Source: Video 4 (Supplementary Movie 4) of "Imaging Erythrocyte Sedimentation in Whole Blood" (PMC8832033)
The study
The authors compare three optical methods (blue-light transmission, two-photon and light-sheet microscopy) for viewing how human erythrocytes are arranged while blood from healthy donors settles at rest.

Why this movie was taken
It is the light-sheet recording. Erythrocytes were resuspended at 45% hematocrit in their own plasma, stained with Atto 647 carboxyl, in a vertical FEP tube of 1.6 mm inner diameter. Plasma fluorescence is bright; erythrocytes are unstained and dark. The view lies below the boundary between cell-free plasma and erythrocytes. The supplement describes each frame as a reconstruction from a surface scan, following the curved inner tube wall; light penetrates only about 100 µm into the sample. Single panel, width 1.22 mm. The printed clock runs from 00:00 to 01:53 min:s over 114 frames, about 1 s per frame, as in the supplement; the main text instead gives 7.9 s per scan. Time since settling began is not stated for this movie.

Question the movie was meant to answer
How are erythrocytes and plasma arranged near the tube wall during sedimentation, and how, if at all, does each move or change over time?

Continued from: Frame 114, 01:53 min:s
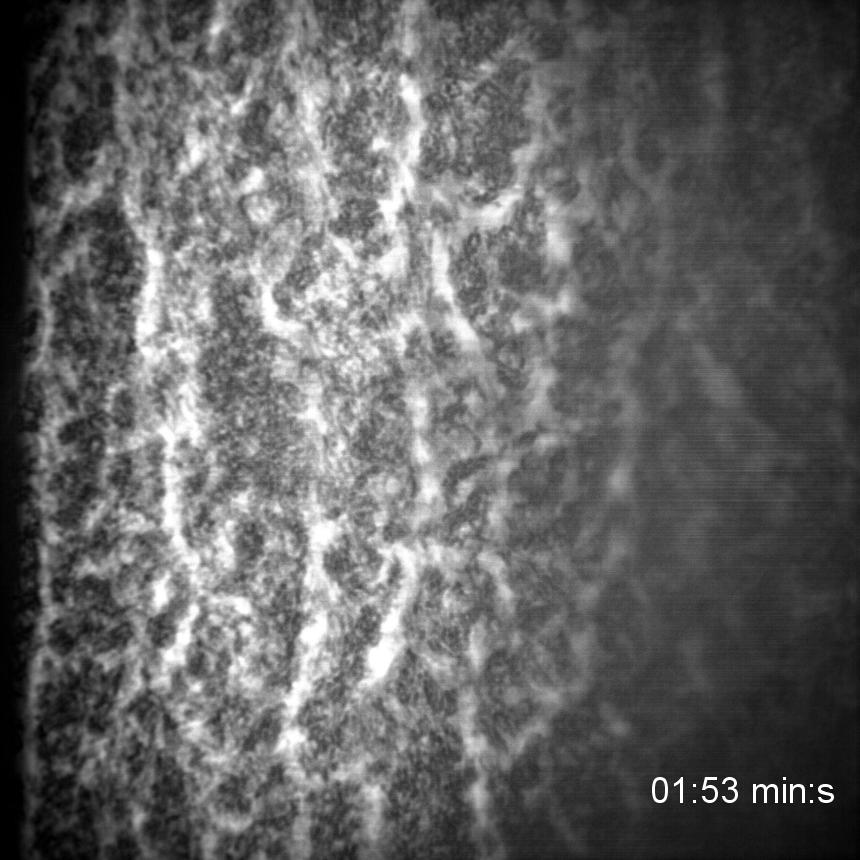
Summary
Aggregated erythrocytes sink as a connected, probably rouleaux-based network, and displaced plasma must pass upward through its gaps. From 00:00, dark aggregates tens to over a hundred micrometres wide are bordered by branching plasma seams, and both descend together. The mass does not sink as a block. Near the brighter lateral edge it slows from about 8 to 3 µm/s and in the middle from about 11 to 5 µm/s, levelling off after about 01:14. On the opposite, dimmer side it slows only from about 13 to 8–9 µm/s. The far side therefore goes from 1.5 times to about three times the edge speed. Compaction probably contributes to the slowing, but does not by itself explain why one side slows so much more.

The network also rearranges internally. The channel between the teardrop and oval aggregates joins at 00:12, is plugged by 00:16, reopens by 00:24, is plugged again by 00:32 and reopens by 00:36. It then stays traceable for at least 45 s, although its lower limb thins from about 01:06. Above the oval, the network is pulled apart: from 00:12 to 00:47 the space between the oval and a lagging aggregate above widens by about 100 µm, mostly before 00:36. From about 00:53 neighbours keep their order, with exchange concentrated along a few aggregate borders. From 01:38 one aggregate loosens into a mesh of small clusters and stays so to the end.

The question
The movie answers the question partly. It answers arrangement clearly: near the wall, erythrocytes lie in large aggregates separated by connected plasma seams (00:00, 00:41, 01:14). It also clearly shows the erythrocytes descending as a slowing, increasingly sheared mass (00:00 to 01:14), with seams that travel along and repeatedly close, reopen and merge (00:12–00:36).

It does not answer how plasma itself flows. Evenly dyed fluid reveals gap shape, not motion, and the one upward extension of a seam (01:06) was not sustained. In the study's transmission recording, by contrast, bright plasma features can be followed climbing through the settling cells over millimetres within minutes. The absolute speeds depend on the clock. At 1 s per scan they reach 3–13 µm/s, against roughly 0.3–2.5 µm/s for the sinking boundary in the transmission and two-photon recordings; 7.9 s per scan would bring them to about 0.4–1.6 µm/s, a closer match, though containers and samples differ. The tube's interior was not sampled.

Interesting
1. One channel is plugged and reopened at the same site. It may be a mechanical weak point where plasma pressure builds and releases. I am confident of the switching, but not of the cause, because cells moving in depth could mimic it. Fast volumetric imaging with tracer beads in the plasma would test this.

2. Shear grows as one side of the mass slows. Drag or adhesion at the wall may be stronger on that side, or the dimmer side may be seen slightly deeper, away from the wall. I am confident of the speed difference and unsure of its cause. Recording the same tube lit from the other side, and in a coated tube, would separate these.

3. Some aggregates loosen into small dark clusters in plasma (above the oval at 00:20; the speckled aggregate from 01:38). At the first site cells above lag behind the oval, so stretching probably breaks contacts between rouleaux; the cause at the second is less clear. Channel switching also becomes rarer after about 00:41, as the stretching fades. I am fairly sure of the appearance and the stretch, less of the link. Sparsely labelled erythrocytes tracked in three dimensions would show whether cells separate or merely leave the imaged surface.

